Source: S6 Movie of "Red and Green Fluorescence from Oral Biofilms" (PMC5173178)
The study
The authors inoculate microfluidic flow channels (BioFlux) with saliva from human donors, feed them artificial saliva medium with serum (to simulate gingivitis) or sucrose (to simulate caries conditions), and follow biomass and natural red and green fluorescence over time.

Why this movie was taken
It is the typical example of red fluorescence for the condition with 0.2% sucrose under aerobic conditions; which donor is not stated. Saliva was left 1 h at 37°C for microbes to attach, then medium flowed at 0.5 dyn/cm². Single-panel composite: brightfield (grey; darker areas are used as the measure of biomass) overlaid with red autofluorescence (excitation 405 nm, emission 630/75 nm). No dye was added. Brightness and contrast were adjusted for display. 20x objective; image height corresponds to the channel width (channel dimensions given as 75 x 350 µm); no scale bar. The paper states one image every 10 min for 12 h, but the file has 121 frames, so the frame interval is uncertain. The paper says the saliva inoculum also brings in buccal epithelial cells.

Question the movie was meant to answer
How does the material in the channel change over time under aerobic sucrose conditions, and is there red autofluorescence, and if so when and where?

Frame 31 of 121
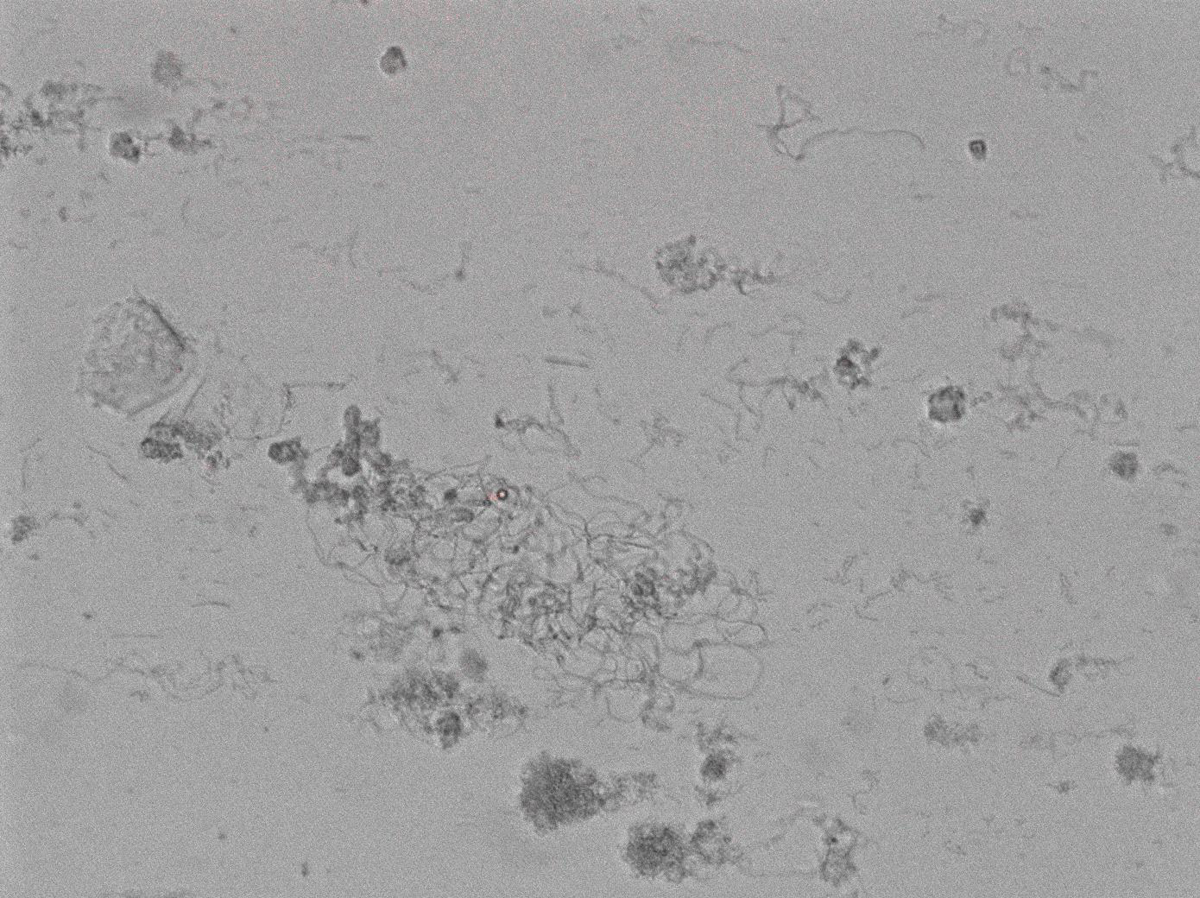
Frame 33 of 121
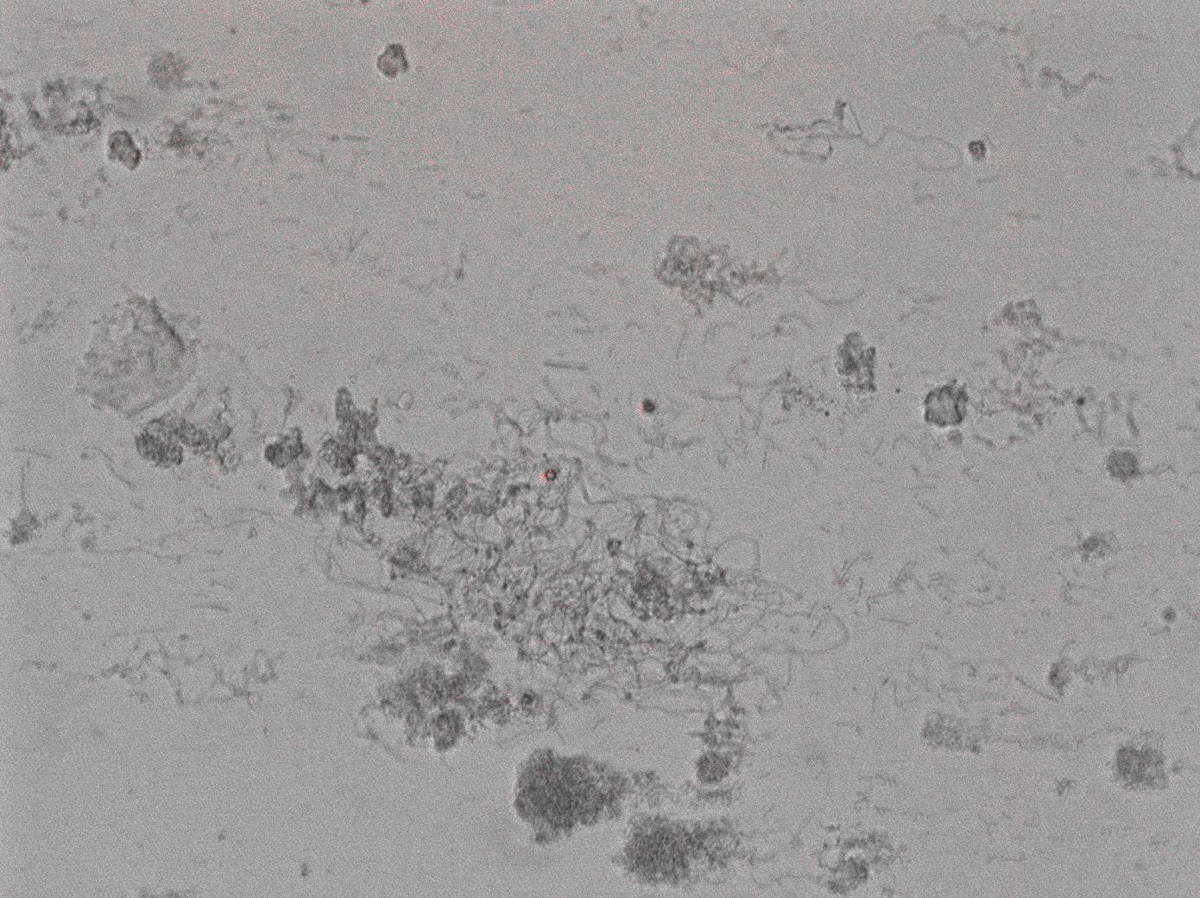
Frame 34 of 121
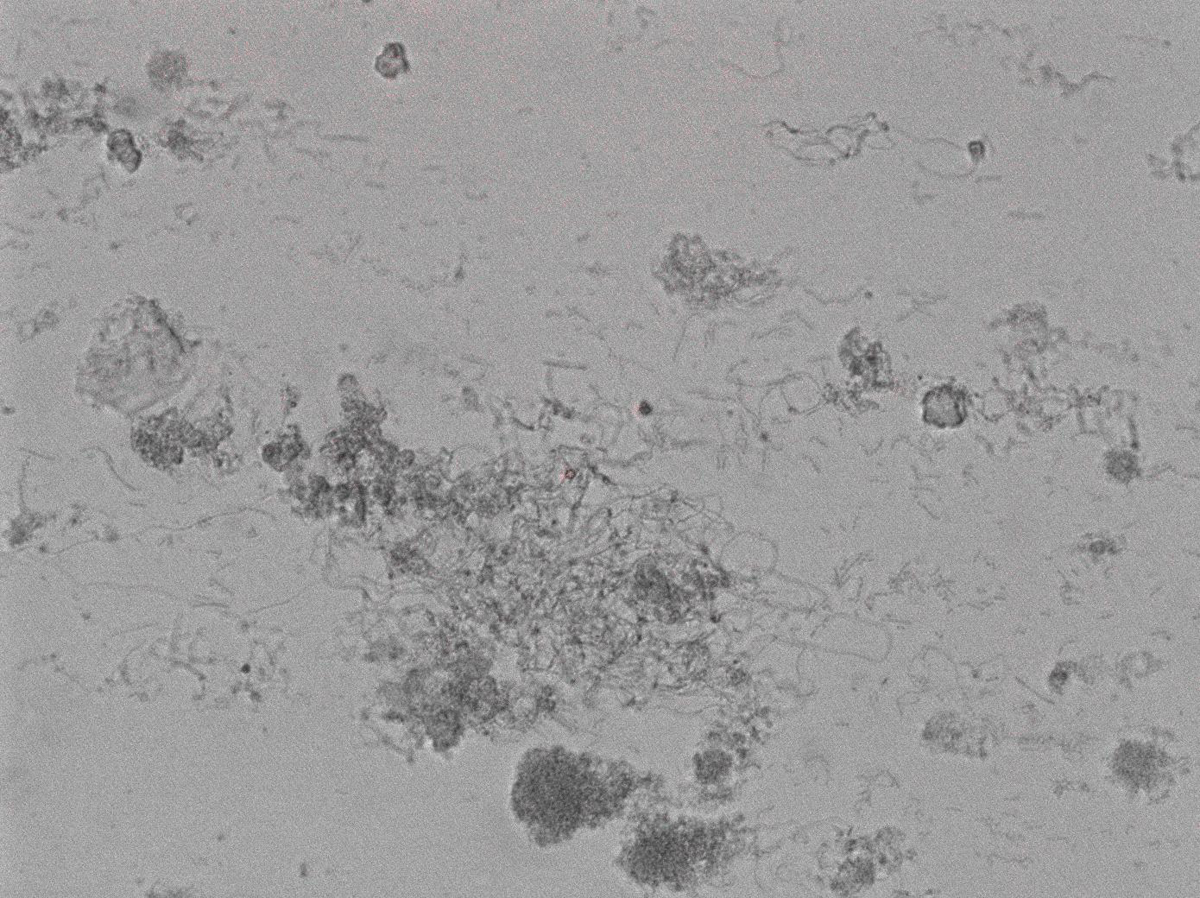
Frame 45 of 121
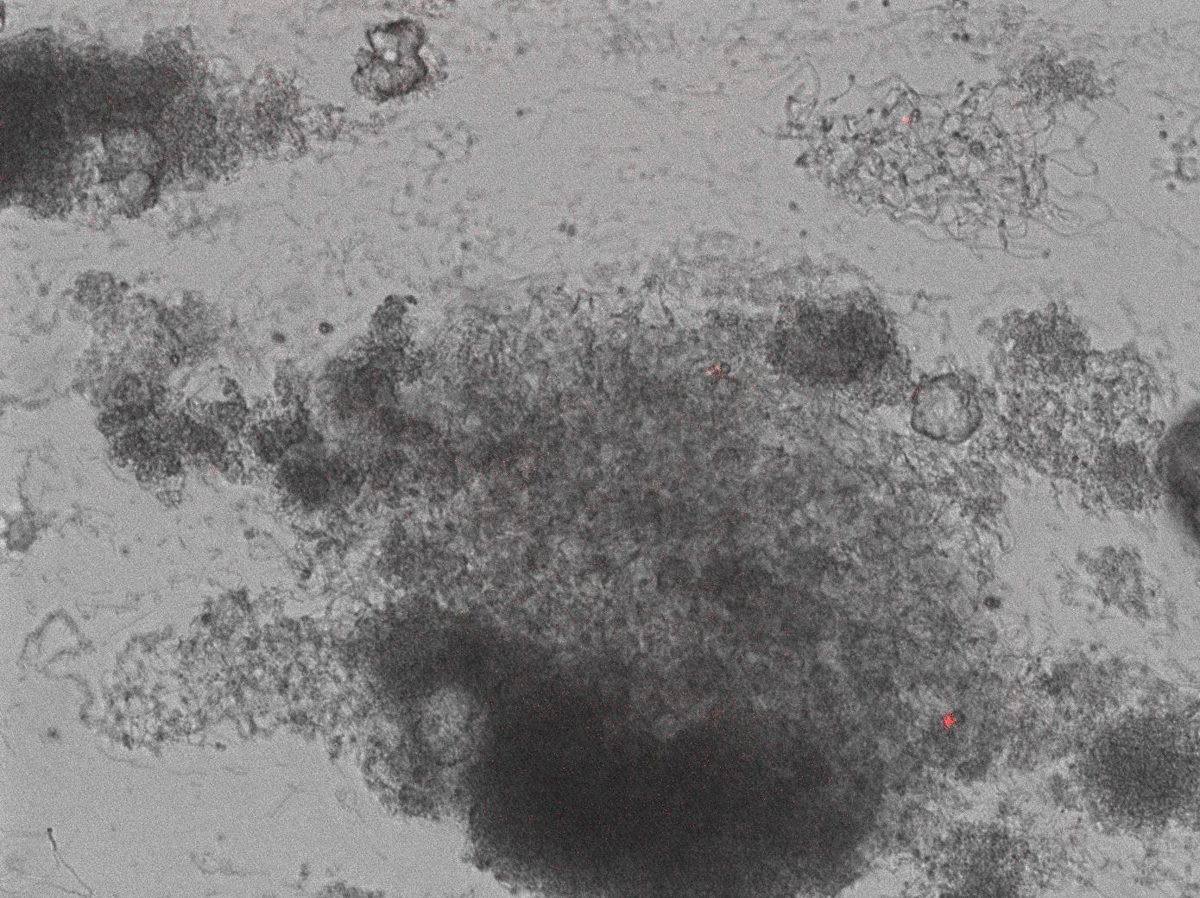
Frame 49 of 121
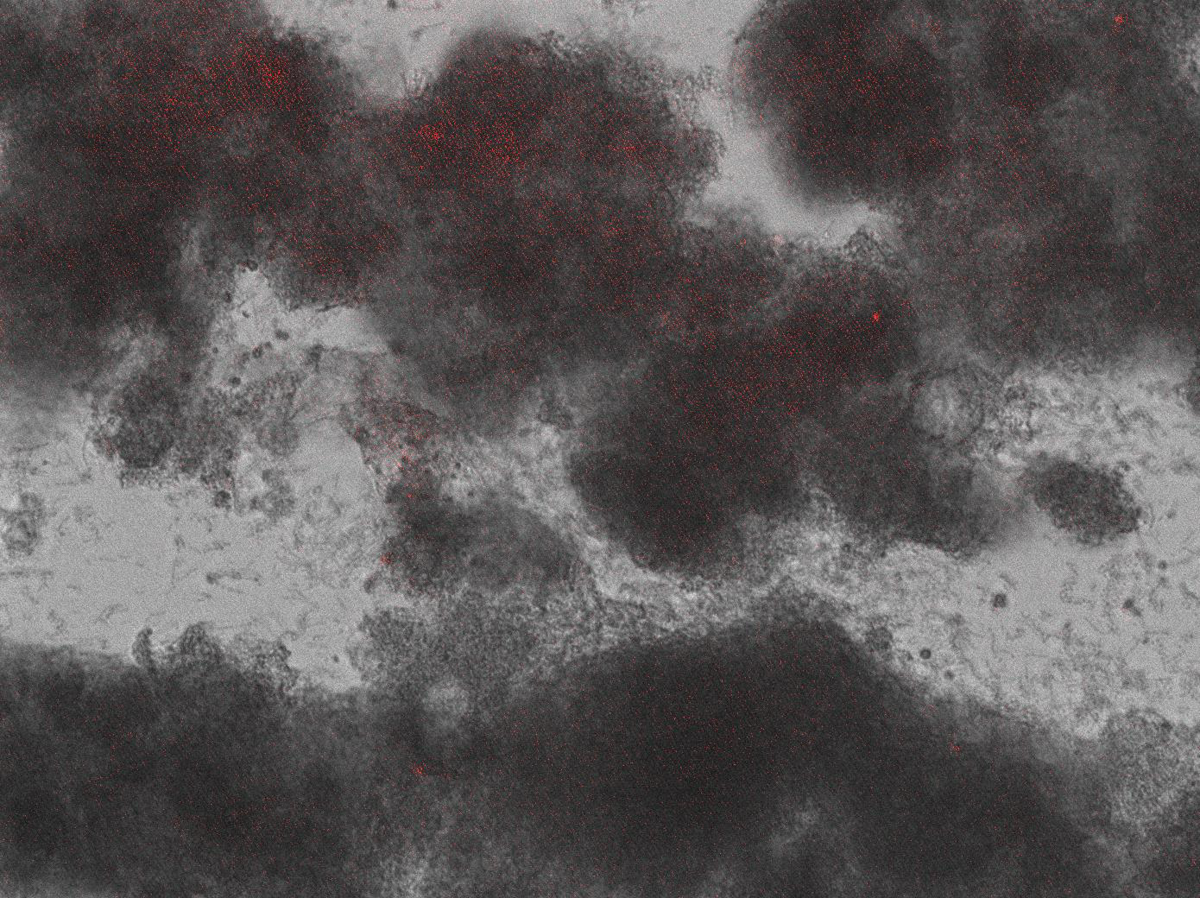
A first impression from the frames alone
A founder colony stays anchored throughout and gains a broad granular skirt. Seen: a faint dot becomes a dark-rimmed, pale-centred dome that is buried and uncovered in the same place. By frame 66 a wider granular rim surrounds the pale centre, broader than the sharp rim at frame 45, and it then hardly changes. Inference: the dome grips strongly and traps or sheds cells around its base, so it could act as a retention point for rebuilding. The pale centre may be lens-like optics of a smooth dome, or matrix-rich or hollow.

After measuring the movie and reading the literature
One pale colony stays put and gains skirt
In a saliva-grown biofilm, one of four pale, ring-outlined bacterial colonies stayed in place while thick clumps came and went over it, and ended up with a collar of cells around it; because the other three were lost, such colonies are not shown to grip better than the rest.

What could not be tested comes first: no stain, species probe, confocal section or shear step exists for this movie, so grip strength, matrix and cause stay open. The one available test of the claim that such domes grip strongly went against it: of four pale ring-outlined colonies in the field, one stayed.

That one is real. A speck on the floor darkens slowly from the first frames and by about frame 31 becomes a dark-rimmed, pale-centred dome. Its rim widens from 13 px at frame 31 to 33 px at frame 45 and levels off at 41-43 px, about 16 um. Thick mats cover and uncover it during frames 46-64. Afterwards, a ring score computed over the whole field peaks at this spot (frames 63, 64, 66, 121), while the sites of the other three domes score near or below zero. The top dome is gone by frame 47, the upper-left pair by about 50, and the lower one between 62 and 63. Two results weaken continuity: surface texture from frame 46 is no longer recognisable by frame 63, and at frames 53-54 the centre turns dark. Position and ring shape still make one persisting colony the simplest reading.

The collar is also real. The half-recovery radius grows from 37 px (frame 45) and 47 px (frame 52) to 61-65 px. Its inner part formed largely while the view was blocked. Its outer lower-left part appears between frames 63 and 64 and then stays the same. That is too abrupt for growth and suggests settled or left-behind material, but capture from flow and mat residue cannot be told apart.

The later stillness belongs to the whole field, not the dome (global correlation 0.975 between frames 66 and 121), and the paper's Figure 4C already plots a plateau for this condition.

The pale centre is probably optical: S. mutans colonies have been reported to turn from black to white in brightfield as they thicken (PMC13101519). Here some light is also lost, so it is not a pure lens. Low autofluorescence of the disc does not separate matrix-rich, hollow or simply small colonies.

The source paper shows a comparable ring-outlined colony at 6 and 12 h in Figure 2B without comment, and an ordinary opaque colony persists in the anaerobic sucrose movie. The closest precedent is the rotund S. mutans core with a corona (PMC7275741). What remains new is the time course of one dome through sloughing: a confirmed observation of a known kind, with an overreaching mechanism.

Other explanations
1. Skirt is outgrowth of the dome or attached neighbours (~25%). For: granular mats already abut it at f45-48, and loose cells line the rim at f53. Against: rim radius had levelled off; the outer lower-left part appears in one frame and then does not grow. The inner collar formed while the view was largely blocked (f55-62), so outgrowth there is not excluded.
2. Skirt is residue of a departing mat, not capture from flow (~35%). For: it is first seen as the mats clear at f63-64. Not separable from capture at this frame interval.
3. Skirt is defocus or optics only (~5%). Against: nearby floor texture stays sharp.
4. Pale centre is hollow (~10%) or matrix-rich (~25%, compatible with the best explanation). Low autofluorescence fits both; pale already at f34-40 with radius 7-10 um; no dispersal seen. Untested.
5. Air bubble or epithelial cell (~3%). Against: gradual growth from a speck, lobed textured outline.
6. Retention point for rebuilding (~7%). Against: 1 of 4 domes kept; an opaque colony in S4 also persists; returning material arrives as large clumps, not as growth from the dome. For: the collar does sit around the dome.
7. A different colony re-occupying the same spot after f54 (~5%). For: texture template is lost and the pale centre vanishes at f53-54. Against: the ring is seen in place at f55-57 and f60-62 and is the field maximum at f63 at the same coordinates.

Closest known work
Nearest opened: PMC7275741 (keyword passages): dome-like 'rotund' communities on carious teeth with an S. mutans core and a corona of other bacteria, built up over time in vitro by an extracellular scaffold. Same: compact dome with a surrounding layer. Differs: species and matrix identified; no burial and uncovering in the passages read. 
PMC13101519 (opened, keyword passages): S. mutans in sucrose forms dense flow-cell clusters whose centre turns from black to white in brightfield when multilayered. Same: dark-to-pale change. Differs: single species, no collar.
Abstracts only, from searches: PMC4327733 (EPS gives cohesion and promotes local accumulation), PMC4538384 (flocs adhere to micropillars), PMC3320608 (EPS and 3D architecture).
Left as new: only the time course of one such dome through sloughing, with a collar whose outer part appears in one frame step.

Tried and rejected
- Floor speck at (998,600) as drift control: stable only in clear frames from f49; not usable before.
- Ring-centre search: scoring changed at f31, so its jump at f30-31 is an artefact; fixed-centre profiles used instead.
- Texture template from f46: falls to null for the dome itself by f63, so it cannot prove identity; replaced by the field-wide ring score, which is tuned to the target's final radius and so favours rings of that size.
- S5 as a repeat: same field.
- Stasis after f66 as a property of the skirt: whole field is static.
- My earlier statement that the disc stays pale whenever buried: withdrawn, false at f53-54.
- Random-position test: positions overlap, a descriptive rank and not a p-value.

